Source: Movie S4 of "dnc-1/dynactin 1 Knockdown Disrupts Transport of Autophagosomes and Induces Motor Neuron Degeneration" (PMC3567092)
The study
The authors made C. elegans in which dnc-1, the worm homolog of human dynactin 1 (part of the dynein/dynactin motor complex), is knocked down by a small hairpin RNA only in motor neurons (acr2 promoter). They test what this does to axonal transport, autophagy and the neurons.

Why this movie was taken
It is part of the live imaging of autophagosome transport in axons of cultured neurons; a companion movie shows a control neuron. Filmed here is a primary motor neuron from dnc-1 knockdown worms, cultured from embryonic cells on a glass-bottom dish. Green is GFP expressed together with the hairpin RNA, and shows the neuron and its axon. Red is DsRed-tagged Lgg1 (ATG8), which is diffuse in the neuron and forms distinct puncta on autophagosomes. Single panel, 63x oil objective, room temperature. The methods give 1-2 frames per second for this assay; no clock or scale bar is visible in the first and last frames, and the file contains many repeated frames, so playback time is not real time.

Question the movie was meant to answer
Do the red puncta move along the axon of this neuron, and if so in which direction, how far and how steadily?

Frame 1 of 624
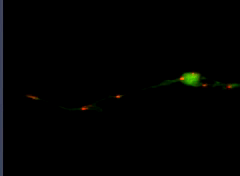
This cultured motor neuron is set up to show whether autophagosomes can still travel along its axon when dynactin is short. In other neurons, autophagosomes form largely in the distal axon, where LGG-1/Atg8 becomes lipid-linked to the growing membrane. Dynein then carries them along microtubules toward the cell body, maturing by fusion with lysosomes on the way. Dynactin helps dynein bind cargo and start and sustain long runs. Knocking down dnc-1 should therefore weaken retrograde movement, leaving autophagosomes stationary or moving in short, erratic bouts, and possibly accumulating.

The neuron expresses the hairpin construct, since GFP fills its rounded cell body and, more faintly, processes leaving opposite sides. The longer, thinner one is probably the axon. DsRed::LGG-1 is concentrated in a few discrete puncta: one where this process joins the cell body, others spaced along it, including one at a small fork, and an elongated one at the far end of its visible course. More lie at the cell body's edge and along the opposite process. These are probably autophagosomes, or clusters too close to resolve, although DsRed fusions can also aggregate. The neuron thus holds candidate cargo far from the cell body, but one frame cannot distinguish stalled cargo from cargo in transit.

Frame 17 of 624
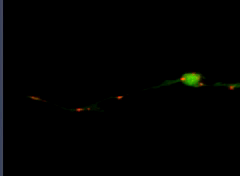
Autophagosomes in this neuron are not completely immobile, but their movement is local and has no consistent direction. The punctum where the axon joins the cell body holds its place, whereas the one midway along the axon steps toward the cell body by about a quarter of a cell-body diameter and then slips most of the way back, a short inward bout that is not sustained. At the fork, the DsRed::LGG-1 cluster resolves late in the interval into a larger punctum, displaced away from the cell body by roughly a third of its diameter, and a smaller one left behind. This supports the earlier suspicion of unresolved clusters.

Near the distal end, faint LGG-1 signal appears on the cell-body side of the elongated punctum and extends toward the fork, but later lies back beside that punctum. It could be one carrier reversing or different carriers passing through focus. In the opposite process, the punctum nearest the cell body moves inward to its edge.

Short bouts like these could reflect residual dynein activity opposed by kinesin, though diffusion or tethering is also possible. No punctum makes a sustained run here.

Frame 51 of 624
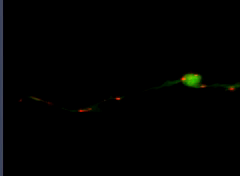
Autophagosomes in the distal axon are rearranging in both directions, without a sustained run toward the cell body. DsRed::LGG-1 fades from the elongated distal structure while its GFP persists, so that structure is probably partly a swelling of the axon that held LGG-1 carriers rather than one long punctum. Late in the interval, separate faint puncta lie on either side of it. The cell-body-side one probably left the swelling, whereas the distal one could have come out of it or in from beyond.

At the fork, the larger punctum creeps away from the cell body, then shifts back until its signal bridges to the nearly stationary smaller one; they may be clustering, but fusion cannot be resolved. A faint speck appears beside the mid-axon punctum, travels partway toward the fork, then stops. In the opposite process, the punctum at the cell body edge moves slightly outward again. Such reversals fit weak dynein runs opposed by kinesin, with most bright puncta still held in place.

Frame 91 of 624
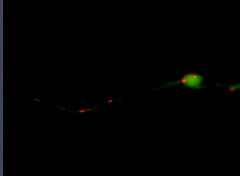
Some autophagosomes in this neuron can still travel toward the cell body, but not steadily. LGG-1 signal from the cell-body side of the distal swelling advances roughly one cell-body diameter toward the fork. It stops just short of the cluster there, then spreads into two faint puncta, the larger lying back toward the swelling. If this is one carrier, it made the longest inward run so far, consistent with residual dynein activity that is not maintained.

The mid-axon punctum, stationary until now, steps away from the cell body, partly returns, then moves farther out by about its own length. Kinesin probably dominates these bouts. The fork cluster stays put.

The punctum at the opposite process's base wavers, then disappears from there as puncta appear on the cell body's lower and then far edge. It probably entered the cell body, but the later sightings may be different carriers. If that process has dendrite-like, minus-end-out microtubules, entry would not require dynein.

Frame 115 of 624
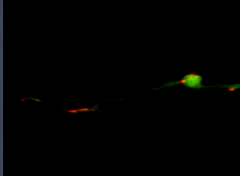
The longest steady run so far carries an autophagosome away from the cell body. The mid-axon LGG-1 punctum continues the outward movement it began earlier, covering slightly more than one cell-body diameter without visibly reversing. It slows near the fork, then advances again and joins the cluster there, leaving its former site empty. If microtubules are plus-end-out, as in other axons, kinesin probably drove this run with little effective opposition from dynein. Outward travel is not by itself a sign of dynactin shortage, because in the companion control neuron carriers also run outward, one of them along most of the axon.

The cluster is also gaining material from the distal side: the faint puncta that had stopped short of it are no longer separate early on, as its main punctum lies about its own length farther out. The result is a longer, brighter stretch of LGG-1, so this site may trap carriers arriving from both directions; fusion remains unresolved.

The puncta at the axon's base and in the opposite process stay put. Distal LGG-1 brightens together with GFP, so refocusing could explain its reappearance.

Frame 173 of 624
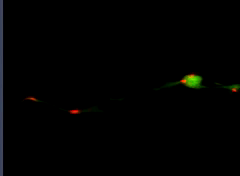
Autophagosomes near the fork are collecting into one compact mass, with one probable escape toward the cell body. The cell-body-side punctum of the LGG-1 cluster first pulls away from its partner toward the fork, a short inward step that probably reflects brief dynein engagement. Meanwhile a fainter speck appears at the fork, passes through its inner branch and advances about half a cell-body diameter into the mid-axon before vanishing; it probably split from the cluster and went out of focus or ran on unseen. The cell-body-side punctum then reverses and moves outward by most of a cell-body diameter until it merges with the nearly stationary distal punctum. The two signals become one short, bright body that persists. This could be fusion, tethering or close packing, which the optics cannot separate.

The collecting point now lies distal to the fork, where little LGG-1 remains, so the branch itself is probably not the trap I suggested; the held punctum may be what newcomers meet.

In the distal swelling, LGG-1 shifts back and forth, concentrating at the far end and then about half a cell-body diameter inward. GFP persists there, so carriers probably shuttle within the swelling without leaving it. The puncta at the axon's base and in the opposite process remain essentially in place.

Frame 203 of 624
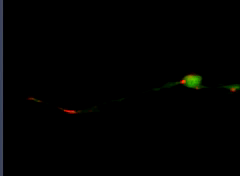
The collected autophagosomes are loosening again without heading home, which makes complete fusion into one body less likely. From the compact LGG-1 mass, a small punctum separates toward the fork, about half a cell-body diameter inward, then lingers and fades: a short inward bout, probably dynein-driven, that is not sustained. Faint LGG-1 also appears on the distal side, and the mass stretches into a beaded streak before contracting partly, its bright center now about a quarter of a cell-body diameter farther out. The distal material could have come from the mass or from the swelling, where LGG-1 spreads toward both ends and briefly extends inward. Carriers there probably remain loosely packed and pulled both ways.

On the other side, a small punctum at the cell body's lower edge seems to move into the opposite process, nearly one cell-body diameter out, then return, although two carriers could give the same sequence. The puncta at the axon's base and farther along the opposite process stay in place.

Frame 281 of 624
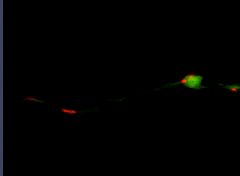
The autophagosome that broke away toward the cell body fails to get home and is drawn back to the collecting mass. Its faint LGG-1 punctum wavers near the fork, then moves outward by roughly two-thirds of a cell-body diameter, docks on the mass and is no longer resolved from it. Its earlier fading was therefore probably defocus rather than loss. Kinesin probably took over once dynein let go. Repeated capture at nearly the same place fits a local tether or obstruction, though neither is visible.

Distally, the swelling also exchanges carriers without net progress. LGG-1 separates beyond its far end, then draws back, while a faint speck on its inner side advances about half a cell-body diameter toward the mass before fading out short of it.

The punctum at the axon's base stays put. In the opposite process, the punctum farther along shifts briefly away from the cell body, toward the edge of the field, and is soon back at its site, so it is held loosely rather than fixed. The one at the cell body's lower edge vanishes early, with no exit route visible.

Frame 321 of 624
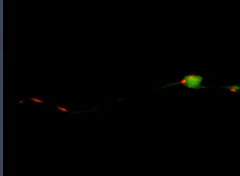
The collected autophagosomes can be hauled as a group, and again the haul is away from the cell body. The LGG-1 mass first extends a faint tail outward, then resolves into two beads and condenses at its inner end, where it holds still. Late in the interval its bright core moves outward quickly by about half a cell-body diameter, leaving GFP-filled axon behind with almost no LGG-1. This weakens my idea of a fixed tether or obstruction: the carriers probably cling to one another or share a track, and kinesin can shift them when dynein offers little opposition.

In the distal swelling, LGG-1 redistributes inward until it fills most of the GFP-bright length, a short inward shift. A separate punctum then becomes distinct beyond the far end, either left behind or arriving from farther out. Just after the mass's outward tail shortens, a small LGG-1 punctum appears in the gap close to the swelling and then becomes continuous with the swelling's inner end. It could be a fragment of that tail crossing the gap, or a carrier that left the swelling and returned; the middle of the gap shows no continuous track.

The puncta at the axon's base and in the opposite process remain in place.

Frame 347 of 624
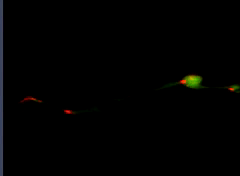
The collected autophagosomes are pulled back toward the cell body almost as soon as they had been hauled out, so kinesin's advantage on this cargo is not lasting. The bright core of the LGG-1 mass jumps inward by roughly a third of a cell-body diameter, leaving a faint tail at its outer site that then disappears, perhaps by rejoining the core. The compact mass slips slightly outward and creeps inward again, regaining only part of the ground lost in the last haul. This suggests that dynein can still move a large load, but not keep it moving. Elastic recoil of a stretched, linked cluster could also explain the fast first step.

In the distal swelling, LGG-1 spreads outward until it bridges to the separate distal punctum, draws back into the swelling, then spreads outward again. Carriers there are probably shuttling along one continuous stretch of axon, and none is seen crossing to the mass. The punctum at the axon's base remains in place.

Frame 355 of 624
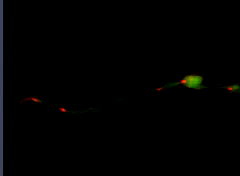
The axon now gains a carrier at its cell-body end, and it too heads the wrong way. A small LGG-1 punctum appears just outside the punctum at the axon's base, then moves outward, fast at first and then slower, ending about one and a third cell-body diameters from it with no visible reversal. The base punctum stays put but becomes shorter and rounder, so the traveller probably split from it, although release from the cell body or entry into focus is also possible. That site may therefore be another loose cluster that kinesin can draw from when dynein opposes it weakly.

The collected mass holds still at first, then steps outward by roughly a third of a cell-body diameter in two decreasing moves, cancelling its recent inward gain. In the distal swelling, LGG-1 instead concentrates at the inner end while the outer part dims. These opposite shifts argue against bulk drift and suggest that each cargo's motor balance is set locally.

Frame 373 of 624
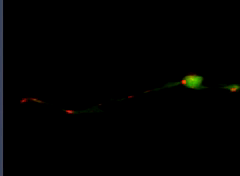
The carrier that left the axon's base keeps going away from the cell body, but now shows that its run can be interrupted. Its LGG-1 punctum speeds up over about one cell-body diameter, slips back inward by roughly a third of one, then appears farther out than before, nearly three diameters from the base. A second, fainter punctum now sits where it had slipped back to, so the traveller may have split, or two carriers may be following one another. Kinesin probably still dominates, with brief dynein engagement.

The collected mass does the opposite, stepping inward by about a third of a cell-body diameter and then creeping, which undoes its last outward step. A faint speck between mass and fork first lies nearer the mass, then farther inward, reaching the fork; it may have been there already and reversed.

In the distal swelling, LGG-1 fades from the inner end and concentrates at the far end, leaving GFP behind. The base punctum stays put. Residual dynein thus wins locally, without bringing cargo home.

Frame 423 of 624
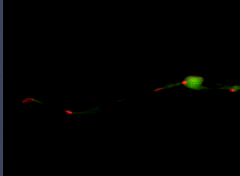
An autophagosome that had been heading outward now turns around before reaching the fork and makes the longest inward journey so far, though not in one run. Its LGG-1 punctum first moves another half a cell-body diameter or so away and reverses. It advances inward, holds briefly and then steps quickly, almost two diameters in all, before slipping back outward by about half a diameter. After a hold it steps inward again, ending about two diameters from its turning point and nearly one and a half short of the axon's base. Dynein probably took over from kinesin, lost ground once and then recovered it. Enough dynactin may remain for occasional longer runs, so my emphasis on only short inward bouts was too strong. The carrier has nevertheless recovered only part of its outward trip.

The fainter punctum on its return path leaves its site before the traveller arrives; weak LGG-1 is then seen nearer the cell body, so it may have gone ahead, although fading is also possible.

The collected mass barely moves meanwhile, and LGG-1 in the distal swelling stays mainly in its outer part. The reversal is therefore specific to this carrier, consistent with a locally set motor balance rather than axon-wide recovery.

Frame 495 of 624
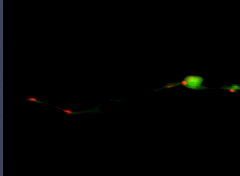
The returning autophagosome gets nearer to the cell body, but by a stop-and-go route rather than one sustained run. Its LGG-1 signal first stretches into a streak along the axon, then gathers at the inner end, a gain of about half a cell-body diameter. It creeps outward by roughly a third of a diameter and then steps inward again, ending a little under one diameter from the base punctum. Dynein is probably winning overall but repeatedly losing engagement, as expected if dynactin is limiting rather than absent. The streak could also be two carriers moving unevenly, since a faint speck already lay ahead of the bright punctum.

In the distal swelling, LGG-1 briefly separates into an inner and an outer punctum, then condenses as its outer part draws inward. The collected mass shifts outward by about a quarter of a diameter and returns. A faint LGG-1 thread now extends from its outer side into the gap, perhaps a carrier leaving or arriving, though sharper focus could also reveal it. The base and opposite-process puncta remain parked.

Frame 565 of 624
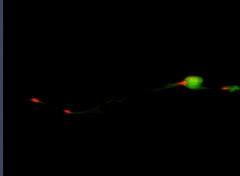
The returning autophagosome finally seems to reach the cell-body end of the axon, slowly and with reversals. Its LGG-1 signal first slips outward by about a third of a cell-body diameter, regains that ground, then lingers as a blurred streak and slips outward once more. Late in the interval it advances inward about one diameter in a quick run and joins the base punctum, which gains an outward tail, probably a last bout of residual dynein. Entry into the cell body is not visible.

The collected mass is also pulled about half a diameter outward and soon springs back, as the thread on its outer side brightens and then fades; opposing motors or elastic recoil could do this. A faint LGG-1 speck left on the mass's inner side is followed by weak signal at the fork's inner branch and then in mid-axon. It may be a small carrier travelling inward, but its identity is not continuous.

In the distal swelling, a bead separates and advances inward into the gap, but the gap soon empties and signal gathers again in the swelling, probably another failed run.

The punctum in the opposite process, parked for most of the movie so far, jumps toward the cell body by nearly half a diameter and stops. The motor responsible is unknown.

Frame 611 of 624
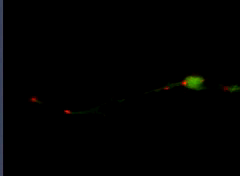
The inward journey does not end in stable delivery: the LGG-1 at the axon's base first gathers into one compact mass against the cell body, as expected if the returning autophagosome docked there, then stretches outward again and releases a punctum. That punctum soon lies about one and a half cell-body diameters down the axon and creeps slightly farther. It then jumps inward by nearly one diameter, slips half a diameter back and recovers a little, a net return of roughly two-thirds of a diameter. It may be the same carrier or another from this cluster, so the inward trip was at best a temporary arrival. Kinesin probably powered the fast exit and residual dynein the return, again without sustained control.

LGG-1 specks come and go around the cell body's edge, but none can be traced to the docked carrier, so entry remains unproven. The collected mass stays put. LGG-1 in the distal swelling briefly separates into two beads, then regroups; its final dimming is probably partly defocus, since the opposite process fades too.

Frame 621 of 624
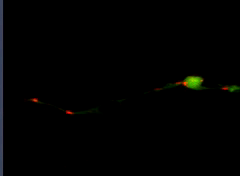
Autophagosomes near the axon's base are now going separate ways. The LGG-1 punctum that had been returning lurches outward until it lies about two cell-body diameters from the base, and then two puncta replace it, a brighter one about three-quarters of a diameter out and a fainter one about one and a half. The inner one continues inward until it nearly touches the base cluster, while the outer regains only about a tenth of a diameter more. The base cluster does not dim as they appear, so the returning signal probably was, or became, two carriers, one gaining ground faster than the other; release from the base or a carrier coming into focus is less likely but possible.

The collected mass and distal swelling hardly move. GFP faintly spans the gap between them when focus is sharp, supporting one continuous axon.

Over this movie, carriers move both ways with pauses, reversals and only temporary arrivals at the base. Carriers in the companion control neuron also move both ways but make much longer uninterrupted runs, so broken runs, rather than outward travel, are what fits weakened dynein-dynactin transport. One neuron of each kind cannot establish it.

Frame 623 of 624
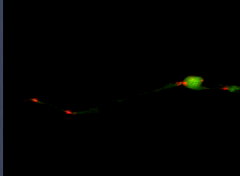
Autophagosomes appear to gather again at the axon's base. The outer LGG-1 punctum is gone from its site, about one and a half cell-body diameters out, while the signal against the base cluster becomes broader and now joins it. The outer carrier probably made a fast inward step of about one diameter and caught up with the inner one, another bout that residual dynein could power. The step itself is not seen, so loss of focus or an outward exit remains possible, although GFP still marks the axon at the vacated site and no new punctum appears farther out.

If so, the separation I described last time was brief. Nothing shows entry into the cell body, and this same cluster has released carriers before, so arrival here is not delivery.

The collected mass gains a faint tail on its fork side but barely shifts, and the distal swelling and opposite-process puncta stay put. Distal cargo therefore ends the movie still far from the cell body.

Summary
In other neurons, autophagosomes form mainly in the distal axon and dynein-dynactin carries them to the cell body, where lysosomes help clear their contents. In this motor neuron, with dnc-1 knocked down, LGG-1 carriers still move, but arrival at the cell body is not secured. Times are frame numbers because no clock is shown; the file holds about 250 distinct images, or roughly two to four minutes at the stated rate.

At frame 1, puncta sit at the axon's base, mid-axon, fork and distal end. By frame 115 the mid-axon carrier has run outward into the fork cluster. By frame 173 this cluster has compacted distal to the fork; it later loosens, recaptures a carrier and shifts both ways. From about frame 351, a carrier leaves the axon's base, travels outward, reverses near frame 380 and probably docks at the base by frame 565. The base releases a punctum by frame 591, and signal gathers there again by 623. Distal carriers mostly shuttle within a GFP-filled swelling. Residual dynein opposed by kinesin probably explains this, but motor activity was not measured.

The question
The movie answers this partly. Puncta move in both directions, mostly in short, interrupted bouts. The longest outward journey covers nearly three cell-body diameters from the base, with one slip back (frames 351-379); another run of slightly more than one diameter ends at the fork cluster (91-115). The longest inward journey gains about two diameters, with a hold and an outward slip of about half a diameter (379-423), then continues haltingly to the base (423-565). No single run exceeds about two diameters without reversing. The collected mass ends a little less than one diameter farther out than the original fork cluster (frames 1 and 623). Some puncta stay parked for long periods. Speeds and absolute distances cannot be given without a scale, and fading or splitting weakens some identities.

In the companion control neuron, carriers also pause and move both ways, so outward travel alone is not a defect. But one control carrier runs outward along most of the axon without visibly reversing, and others make long inward runs. If the magnification is the same, its outward run is more than three times the longest unreversed run here. Shorter, broken runs in both directions thus fit the knockdown, but with one neuron of each kind this is only suggestive.

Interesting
First, carriers gather into a mass that later shifts together (frames 115-173, 281-347 and 499-515). They may be tethered, partly fused or sharing a track; a movable cluster is fairly certain, its cause is not. Electron microscopy, a lysosome marker and a lipidation-defective LGG-1 control would separate clustered autophagosomes, fused compartments and DsRed aggregates.

Second, the axon's base seems to receive and release carriers without visible entry into the cell body (frames 347-373 and 565-623). This could be a bottleneck where dynein must re-engage, or local mixed microtubule polarity. Confidence is moderate for exchange, low for a barrier. Photoconvertible LGG-1 would follow individual carriers, and EBP-2 comets would show microtubule polarity.

Third, carriers in one axon move oppositely at the same time: one travels outward while the distal mass steps inward (frames 355-373). This is fairly clear and suggests locally set motor balance. Labelling dynein and kinesin on tracked carriers, or reducing kinesin-1, would test it.

